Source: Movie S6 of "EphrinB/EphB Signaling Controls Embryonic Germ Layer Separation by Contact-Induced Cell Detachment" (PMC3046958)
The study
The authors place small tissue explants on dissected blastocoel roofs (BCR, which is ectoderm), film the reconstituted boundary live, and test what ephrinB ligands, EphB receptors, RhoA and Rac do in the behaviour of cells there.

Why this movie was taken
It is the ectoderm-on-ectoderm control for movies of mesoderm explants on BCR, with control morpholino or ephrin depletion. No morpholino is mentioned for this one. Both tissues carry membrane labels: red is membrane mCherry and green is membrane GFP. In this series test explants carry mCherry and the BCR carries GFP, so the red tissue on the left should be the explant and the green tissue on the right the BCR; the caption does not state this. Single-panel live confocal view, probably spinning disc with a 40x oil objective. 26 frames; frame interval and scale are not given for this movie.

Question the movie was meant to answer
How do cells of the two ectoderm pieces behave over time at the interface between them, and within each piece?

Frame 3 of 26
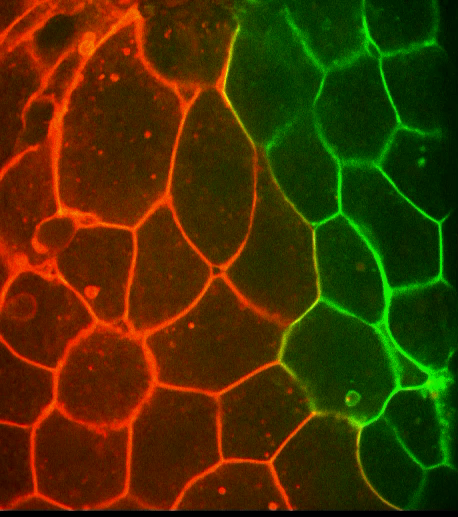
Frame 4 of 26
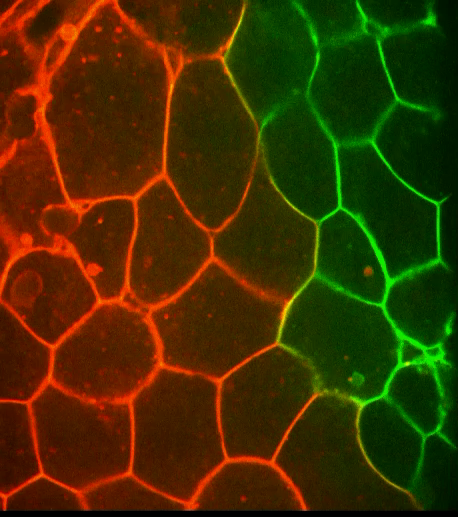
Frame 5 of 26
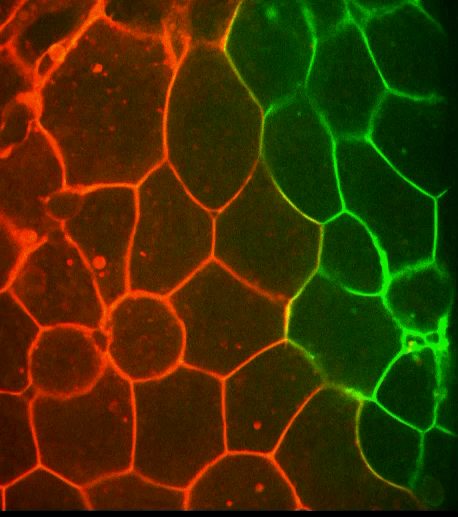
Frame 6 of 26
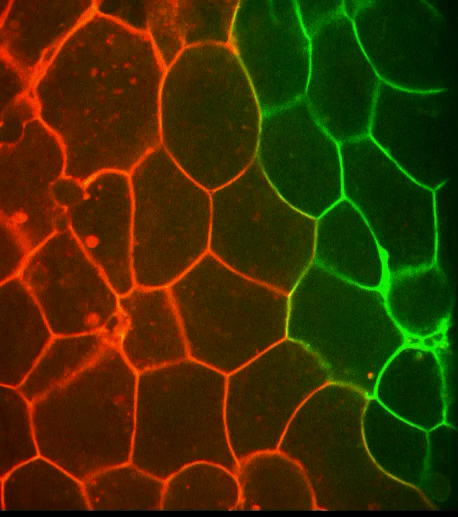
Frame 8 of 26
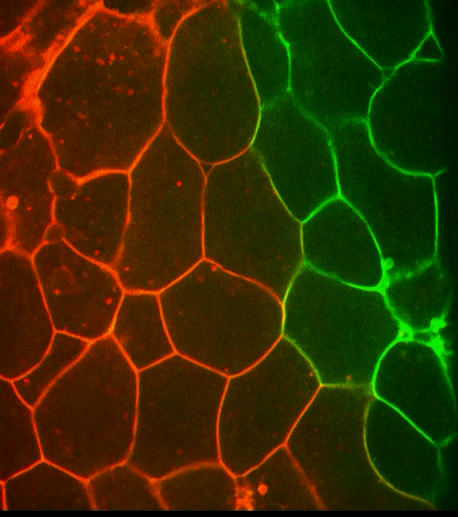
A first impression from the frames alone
A small, outward-bulging profile at a cell corner shrinks, is left stranded within a two-cell junction, then vanishes in one frame. Seen: an mCherry-lined profile sits at a multicellular corner in frame 3. It shrinks over about ten frames while the corner moves away, and by frames 13-14 it is an isolated bead part-way along a two-cell junction. In frame 15 only a continuous junction remains. Its border mostly bulges outward, and small bright beads sit on its rim in frames 6-8 and 12-13. Established: passive spaces between rounded cells usually have sides that curve into the space. Inference: the notes call this a space, but the bulging suggests an object under internal pressure. It could be the tip of a cell withdrawing to another depth, a bleb or cell fragment being consumed, or a sealed fluid pocket shrinking by membrane uptake. The final disappearance within one interval would suit pinching off, withdrawal or collapse.

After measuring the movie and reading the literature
Small rounded pocket between frog cells shrinks
In one film of frog embryo ectoderm, a rounded, faint-rimmed profile between cells shrinks and fades over about a dozen frames; it is most likely an ordinary space between cells, but a cell tip leaving the imaged plane cannot be ruled out.

The claim rests on one event in one movie, and the tests that would decide its nature, z-stacks and a fluid dye, do not exist here. The clearest measurement against a fluid space is that the interiors of both profiles found (2 of 2) are at least as bright as neighbouring cytoplasm. A gap in Movie S1 is near black in 2 of 3 frames measured, and the open cleft in spinning-disc Movie S3 looks dark by eye.

The event itself is real. A rounded profile at a cell corner, several rows behind the interface, falls from about 1159 px at frame 3 to about 351 px at frame 14 with a mostly outward-bulging outline. By 13-14 it lies along a two-cell junction. The first reader's sudden ending is not right: after the ring is lost at 15, a dim, broad stretch of membrane stays until about 17. The reader also missed a second profile at the lower end of the same contact, which holds its size to about frame 18 and fades around 20-24. So 1 of 2 profiles shows the full sequence.

I then compared rim with junction strength. The outlines of the two profiles measure 0.36-0.53 of ordinary junctions. The S1 gap measures 0.44-0.48, and a rounded profile in the same S1 field 1.14-1.16. A dim rim therefore fits one labelled membrane facing a space. It would also fit a weakly labelled cell. In the explant region measured, only 4-8% of other junction pixels are so dim and no such cell stands out, although Movie S2 does contain dark cells with faint rims.

Loss in one plane is weak evidence of closure. An S1 profile becomes a smear and is a ring again within several frames, and an S2 profile nearly closes and reopens. Sharpness over the whole field is steady, which speaks against a global focus shift but not local movement in depth.

I put an ordinary intercellular space at about 45%, a weakly labelled cell tip at 30%, and a bleb or fragment at 14%. Pressure, pinching and membrane uptake remain untested.

Fig. 4E, the figure for this movie, does not show the profile, nor does Fig. S7. The Movie S1 caption does report gap closure in mesoderm. The nearest paper opened describes live gaps in Xenopus mesoderm that shrink and become two-sided. What is left as new is at most one ectodermal example, of low interest.

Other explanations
1. Tip of an unlabelled or weakly labelled cell leaving the plane (about 30%). For: convex outline, same dim rim expected, dark cells with faint rims in S2. In S1 a profile becomes a smear at 28-31 and is a ring again by 36; an S2 profile nearly closes at 36-42 and reopens by 48-54. Against: no dim-rimmed whole cell found in this explant region. A bright red interior does not favour it either, since unlabelled BCR cells look dark in S3 (by eye). 2. Bleb or cell fragment being consumed (about 14%). For: roundness, rim beads, cytoplasm-like interior. Against: no engulfment seen. 3. Tip of a normally labelled cell (about 7%). For: interior. Against: rim too dim. 4. Green BCR cell tip (about 1%): no green rim. 5. Focus shift or bleaching alone (about 3%): sharpness steady, P2 persists.

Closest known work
Nearest: PMC12448319 (opened by passages): live Xenopus prechordal mesoderm, gaps grow, shrink, fuse and split; two-sided gaps appear transiently; contours can bulge. Same: changing gap size and a two-sided stage. Left as new: at most one ectodermal example with an outward bulge, followed until it disappears. That paper mentions spherical inverse blebs in mouse blastocysts under high pressure. PMC10861091 (opened by passages): gaps at 3-cell junctions and two-cell 'bubbles' in chordamesoderm by TEM; fixed, other tissue. PMC3046958 Movie S1 (opened): gap closing in mesoderm. PMC5537356 (passages): nothing on such profiles in those passages. PMC10656516, PMC8445475, PMC9944300 (not opened, search openings only): hydraulic microlumens and inverse blebs in other systems.

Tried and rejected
A missing green rim looked like a membrane difference, but at matched red excess it is only slightly below the general curve (10.6-14 against about 13-20). Smooth interior at frame 3 did not hold later. Global focus shift at 14-15 not seen. Interior darkness as proof of fluid failed: the interior is not dark. The P1 rim trace at frame 9 failed and is not used. Hand-picked arcs (0.28) were biased to the faintest parts; the automatic median is higher. The S3 comparison is by eye on a large cleft, not a matched small pocket.

